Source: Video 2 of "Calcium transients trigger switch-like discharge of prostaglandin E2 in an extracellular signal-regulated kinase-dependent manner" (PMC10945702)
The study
The authors use genetically encoded FRET biosensors to study signalling between neighbouring epithelial cells, in cultured MDCK (dog kidney) cells and in the skin of living mice. Activity of protein kinase A (PKA), which lies downstream of cAMP, serves as a readout of signals that cells receive through Gs-coupled receptors.

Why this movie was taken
It is the in vivo counterpart of the culture experiments. Transgenic "PKAchu" mice expressing the PKA sensor AKAR3EV were anaesthetised with isoflurane, and the basal layer of the ear epidermis was imaged by two-photon microscopy (840 nm excitation). No drug treatment is indicated for this movie. A title card comes first, then a single panel. Colour shows the YPet/ECFP ratio, from 0.7 (dark) to 1.3 (white-yellow); a higher ratio means higher PKA activity. The paper does not identify the black areas. The text gives 1 min intervals; the printed clock reads 60 min at the last frame. Scale bar 200 µm.

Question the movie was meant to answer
Does PKA activity in the basal layer of living mouse epidermis change over time, and if so, where, in what spatial pattern and for how long?

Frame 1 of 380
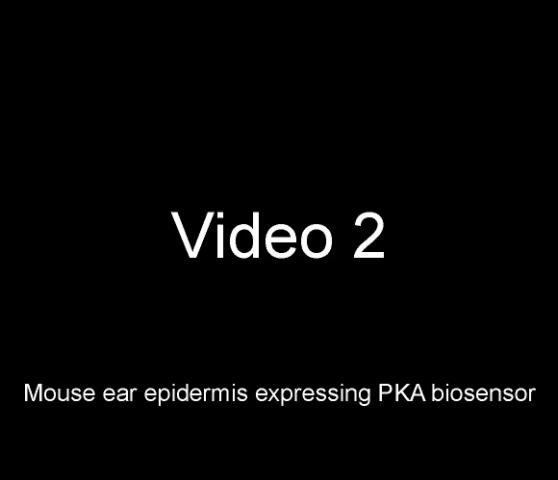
The system is the basal layer of mouse ear epidermis, a sheet of keratinocytes sitting on the basement membrane, joined to one another by adherens junctions and desmosomes and supplying the cells that renew the skin above. These cells can sense their neighbours through Gs-coupled receptors, which bind ligands such as prostaglandins or catecholamines. An occupied receptor activates Gs and then adenylate cyclase, cAMP rises, and PKA's catalytic subunits are freed from their regulatory subunits to phosphorylate their targets; phosphodiesterases and phosphatases bring the signal back down.

AKAR3EV is itself a PKA substrate. Once phosphorylated, it folds so that ECFP passes more energy to YPet, and the ratio climbs. Because phosphatases reverse this, the ratio reports the balance of the two activities, a step or more downstream of any ligand.

The experiment asks whether PKA stays steady in unstimulated living skin or changes locally. A diffusible ligand released at one spot would probably raise PKA in a cluster of neighbours, whereas a blood-borne or anaesthesia-related change should affect the whole field.

The opening card only names the tissue and sensor. No cells are shown, so their resting PKA activity is still unknown.

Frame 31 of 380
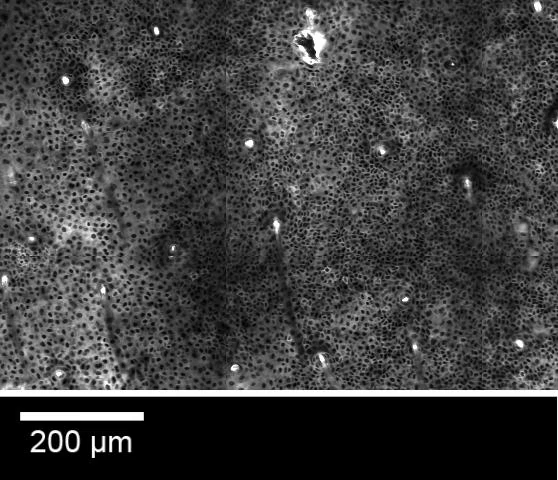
The epidermis now appears as a continuous sheet of several thousand closely packed keratinocytes, nearly all apparently carrying the sensor. Each cell has a brighter rim around a dark centre, probably because AKAR3EV is kept in the cytoplasm and excluded from the nucleus; if so, it reports cytoplasmic PKA.

Cells on one side of the field have larger, more widely spaced nuclei than the small, crowded cells on the other. Because the ear is not flat, the optical plane probably passes from basal cells into the larger suprabasal ones, though true regional differences in density are possible.

Scattered bright spots, some with a dark slanting streak, are probably autofluorescent hair shafts leaving their follicles. The large, ragged bright structure could be debris or damaged tissue, a possible local source of ligand.

This greyscale view appears to show fluorescence intensity rather than the YPet/ECFP ratio, so brighter patches do not mean higher PKA activity, and no signalling change can be read yet.

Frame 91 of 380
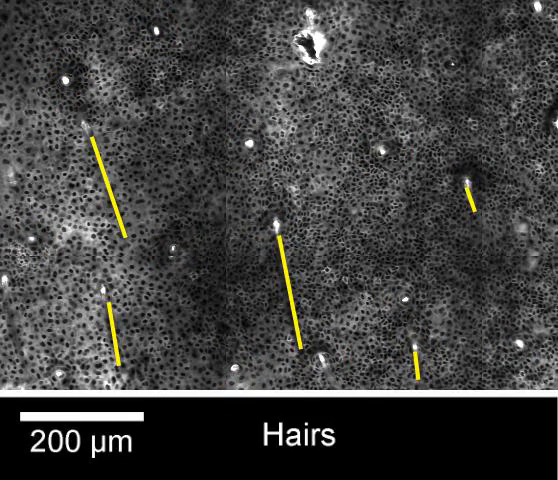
The keratinocytes show no change here: every cell and nucleus keeps its place, so this is the same still image with anatomical labels added, and PKA activity is still unread.

The labels identify about a dozen of the bright spots as hair follicles, where the basal layer dips down around a hair shaft, and the dark streaks as hairs. This supports the earlier reading but refines it: the streaks are the shafts, probably lying over the epidermis and casting shadows by absorbing or scattering light, rather than rows of cells lacking sensor. The marked hairs lean nearly the same way, as expected from the planar cell polarity that aligns follicles in mouse skin.

Follicles interrupt the sheet roughly every 100–200 µm, so any later PKA rise can be checked against them as possible ligand sources. Shaft autofluorescence and shadows could distort the ratio there. The ragged bright structure remains unidentified.

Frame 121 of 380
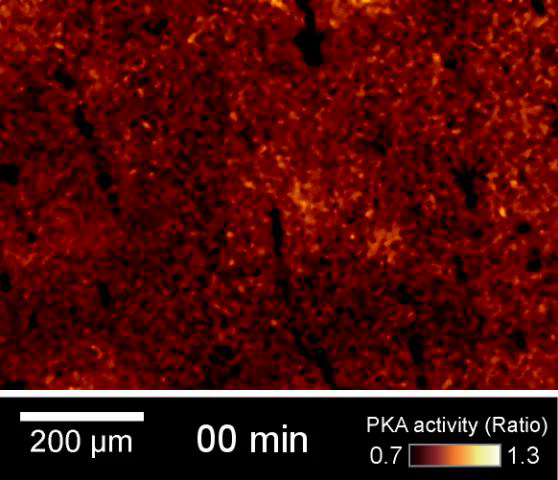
Most basal keratinocytes hold PKA activity low at the start of the recording: AKAR3EV sits near the bottom of its scale across the sheet, so phosphatases and phosphodiesterases probably outweigh the basal cAMP drive. Activity is not uniform, though. Two compact patches in the middle of the field, each about 50–60 µm across and so probably one to two dozen cells, stand above their surroundings, alongside many scattered small spots. A cluster of neighbours is what a locally released Gs ligand would produce, but one time point cannot separate a transient from a stable difference or noise. The clearer patch has no labelled follicle at its centre.

The black areas largely match the follicles, hair shafts and ragged structure, so they probably lack a usable ratio rather than having low PKA. The broadly higher ratio along one side and in a central block begins abruptly at straight lines that also cross the anatomical image. These are probably joins between separately scanned tiles, so the steps should not be read as regional differences in PKA tone; only patches that ignore the joins, or change over time, can be.

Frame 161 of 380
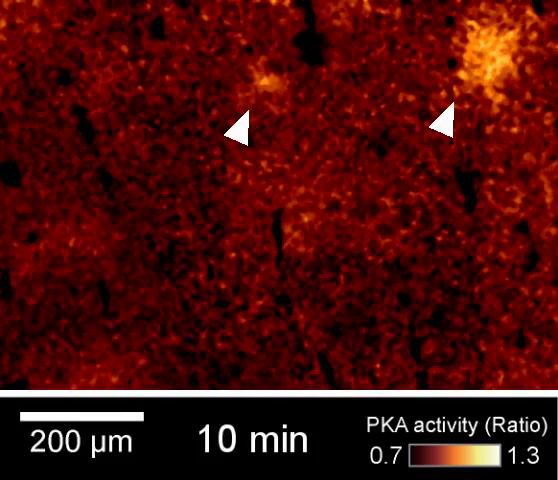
A group of roughly a hundred neighbouring basal keratinocytes has switched on PKA together. Within five minutes, AKAR3EV rises from background to mid-scale or above across a patch about 100 µm wide, while most of the sheet stays low. A second, smaller cluster, about 50 µm across, also stands out; a faint rise near it was already present at 5 min. Such local, separate rises argue against a blood-borne or anaesthetic effect. One or a few cells at each centre probably released a diffusible Gs ligand, with the amount setting how many neighbours respond; in cultured cells, a calcium transient in one cell releases enough prostaglandin E2 to activate PKA in many neighbours (PMC11496778). cAMP passing through gap junctions is an alternative, and outward spread is not resolved here.

The two initial patches prove to be transients, each on its own schedule. The fainter dims by 5 min and is gone by 10. The clearer holds, or slightly strengthens, at 5 min and has mostly faded by 10, as phosphodiesterases and phosphatases restore the resting state. Neither new cluster is centred on a black area, so hairs and follicles are not obvious sources.

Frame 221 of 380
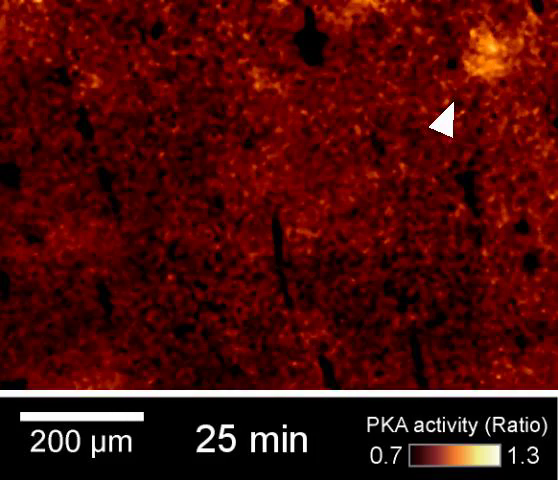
The larger group of keratinocytes is already shutting PKA off, while the smaller one first grows and only then recovers. The smaller group peaks at 15 min, widening from about 50 to 70–80 µm as cells to one side, away from the ragged structure, join in. The cells that responded first are still almost as active at that moment, so this is recruitment of further neighbours, perhaps by continued ligand release, not a ring moving outward. A small gap among the newcomers never held the original core. By 25 min the group has lost more than half of its rise.

The larger group stays active for at least 15 min but contracts from about 105 to 85 µm, its margin returning toward background while the core remains high. As a ligand source weakens and the ligand is diluted or cleared, receptors at the edge should lose drive first, letting phosphodiesterases and phosphatases win there. Cells nearer the source probably received more ligand, or it may still be releasing; cAMP passing through gap junctions could give a similar gradient. The surrounding sheet remains low, except for a faint rise about 40 µm across at 20–25 min between two hairs, too weak to be sure of.

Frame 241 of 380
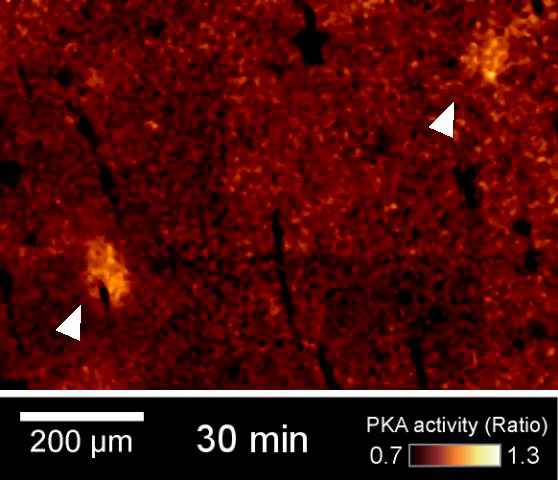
A third group of keratinocytes has switched on PKA by itself. Within five minutes AKAR3EV climbs from background toward mid-scale across several dozen cells, a patch about 70 by 110 µm. It lies roughly 700 µm from the fading group and the sheet between stays low, so this is probably a new local ligand release rather than spread from the first. The patch is smaller than the first group at its largest (about 80 against 105 µm wide at half its height), so fewer cells received enough ligand: probably less was released, or it was cleared sooner, with cAMP passing through gap junctions still possible.

One of the labelled hairs leaves the skin inside this cluster, about 25 µm from its centre. The hair was there at 25 min without any rise, so it alone does not create the signal, and one such contact does not make the hair the source.

The older group is still above background at least 20 min after it appeared, but its active area is dimmer and patchier, as the cells continue back toward rest.

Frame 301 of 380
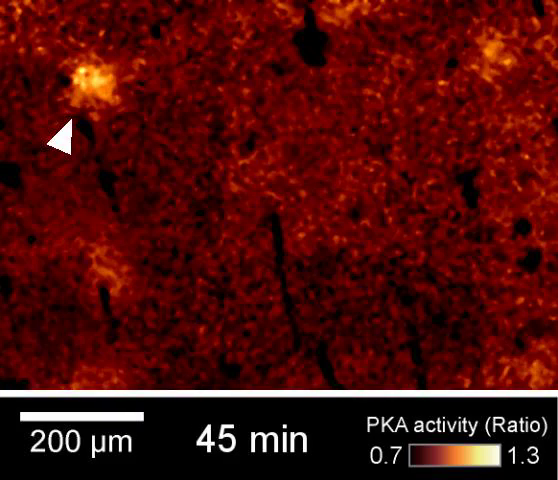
A fourth group of keratinocytes switches on PKA, and this time it builds in stages. A faint rise over a few cells, already there at 25 min and still present at 30 and 35, becomes a core about 30–45 µm wide at 40 min, then a patch about 75–80 µm wide with its highest AKAR3EV ratio near the centre by 45 min. This fits recruitment outward from one or a few cells. A small ligand such as prostaglandin E2 should cross 40 µm within seconds, though, so the steps probably reflect a weak release followed by a larger one, or a slower relay, more than diffusion itself. The group's centre is about 45 µm from a labelled follicle, present before the rise, so the link to hairs remains unproven.

The third group, about 300 µm away, holds its activity to 35 min, eases by 40 and keeps about half of its rise at 45. The sheet between stays low, favouring independent release. The first large group also keeps about half of its original rise, in a core about 60 µm wide, at least 35 min after it appeared. That site was at background before 10 min, so this is prolonged activity, perhaps from residual release, not regionally higher tone. A cluster about 45 µm across near one corner rises at 45 min, a possible further event.

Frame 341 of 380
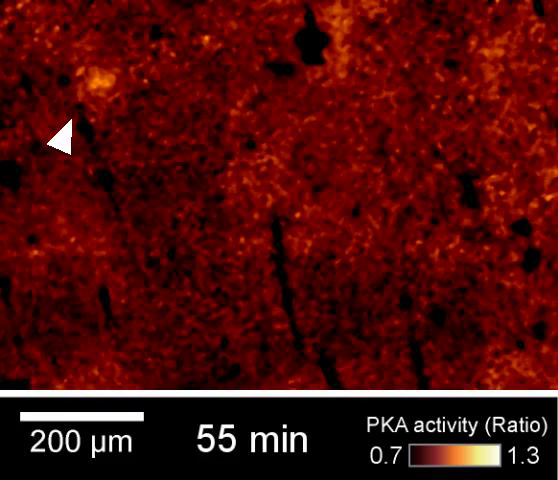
The fourth group of keratinocytes is now shutting PKA off, and it mostly fades in place. AKAR3EV keeps nearly two-thirds of its peak rise at 50 min and about 40% at 55. Only the core then stands out, yet the profile has hardly narrowed: its width at half height stays about 65–75 µm. Cells across the patch are therefore losing activity at similar rates, as if ligand drive fell everywhere and phosphodiesterases and phosphatases acted alike. The first large group differed, with its margin truly retreating, which suggests that its centre was driven longer. Gap-junction cAMP is still not excluded.

The third group keeps somewhat under half of its rise at 50 min and is close to background by 55, so full recovery takes about 25 min. The first group's site has become diffuse but remains above its own level before the response, keeping about a quarter of its rise, so a slow tail of activity explains it better than regional tone. The cluster near the corner has already returned almost to background by 50 min, a response shorter than 10 min.

Beside the ragged structure, a band about 50 by 100 µm has risen by 55 min. This may be a new response, but the nearby dark areas also changed, so a focus shift could contribute.

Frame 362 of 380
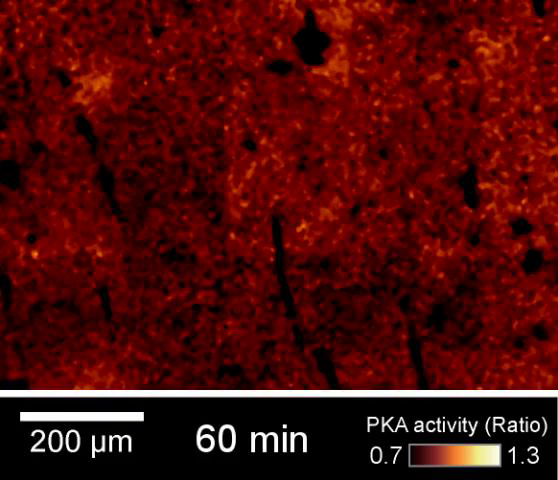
The fourth group of keratinocytes is nearing rest: at 60 min its AKAR3EV ratio is only modestly above background, about 30% of its peak rise, with no bright core. The remaining active area is ragged and still about 60–70 µm across, so it has continued to fade throughout and has not retreated from its edge. Even the centre has probably lost most of its ligand drive, letting phosphodiesterases and phosphatases win there too. Recovery is incomplete 20 min after the core appeared, slow like the third group's. The first group still holds a similar fraction 50 min after it switched on, the longest tail in the field.

The band beside the ragged structure persists in two parts but has not grown into a rounded patch. Local tone, or a focus shift that also altered nearby dark areas, remains as likely as a new response.

Over the hour, PKA rose in separate neighbourhoods, the larger ones about 80–110 µm wide, for tens of minutes while most of the sheet stayed low. Sporadic local release of a Gs ligand fits best, but without a blocker, neither the ligand nor gap-junction cAMP is settled.

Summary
Basal keratinocytes form a continuous sheet in which Gs-coupled receptors raise cAMP and free PKA to phosphorylate its targets, while phosphodiesterases and phosphatases reverse the signal. AKAR3EV reports the balance between kinase and phosphatase. Most of the sheet stayed low for the hour. Of two small patches already raised at the start, one was gone by 10 min; the other held to 5 min and had mostly faded by 10. By 10 min, a group of roughly a hundred cells about 100 µm wide, plus a smaller cluster, had switched PKA on. The smaller one widened to a peak at 15 min and had largely faded by 30; the larger contracted and dimmed, with a tail to the end. A third group, about 70 by 110 µm, rose by 30 min and was close to background by 55. A fourth formed a core at 40 min, widened to about 75–80 µm at 45, then faded in place and had not fully recovered at 60. Probably, one or a few cells in each group released a diffusible Gs ligand that activated their neighbours; in cultured cells, prostaglandin E2 from a single cell can do this (PMC11496778).

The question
PKA activity does change over time in living basal epidermis. It rises sporadically in rounded neighbourhoods, the large ones about 80–110 µm across, at separate sites and moments. Small responses last about 5–20 min; large ones stay above half their peak for roughly 10–30 min, with tails up to at least 50 min. Frames 161, 221, 241, 301, 341 and 362 show this. The movie answers clearly that activity changes and in what pattern, and partly where and for how long: only one field was followed for an hour, shown at 5 min steps, and two large groups had not fully recovered. A brief 45 min rise near one corner, a faint one at 20–25 min and the late band beside the ragged structure may be further events. Straight steps in the ratio are probably tile joins, not tissue differences. The movie does not identify the ligand, the initiating cell or the trigger, and does not exclude cAMP passing through gap junctions.

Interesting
1. The third group surrounded the exit of a labelled hair, and the fourth was centred about 45 µm from a labelled follicle; the first was about 200 µm from any labelled follicle, though a small unlabelled black spot lay beside it (frames 91, 161, 241, 301). Hair movement or follicle cells might trigger release. Confidence is low: a quarter of random positions here lie within about 60 µm of a labelled follicle. In mouse ear, about half of radial ERK bursts (SPREADs) began within 50 µm of follicles, which cover 26% of the skin (PMC4337632). Test by comparing many events with randomised positions, and by deflecting or removing hairs.

2. The fourth group's site already held a small raised spot at 25 min, about 20 min before its peak, and grew far more slowly than a small ligand should diffuse (frames 221, 301). A weak release, or a slow ERK wave, might precede a larger release: SPREADs reach a radius of about 48 µm, advance near 1.5 µm/min and last about 30 min (PMC4337632). In the paper's companion skin movie, similar patches become fewer and fainter after a MEK inhibitor. Confidence is low, since one site shows it. Test with faster imaging of PKA together with calcium or ERK.

3. The first site stayed raised above its own earlier level at 60 min, while the third had nearly recovered by 55; the first contracted as it dimmed, whereas the fourth faded in place (frames 161, 221, 341, 362). Release, clearance or phosphodiesterase activity may differ locally. Confidence is moderate for the difference, low for its cause. Test with longer recordings and phosphodiesterase inhibitors.

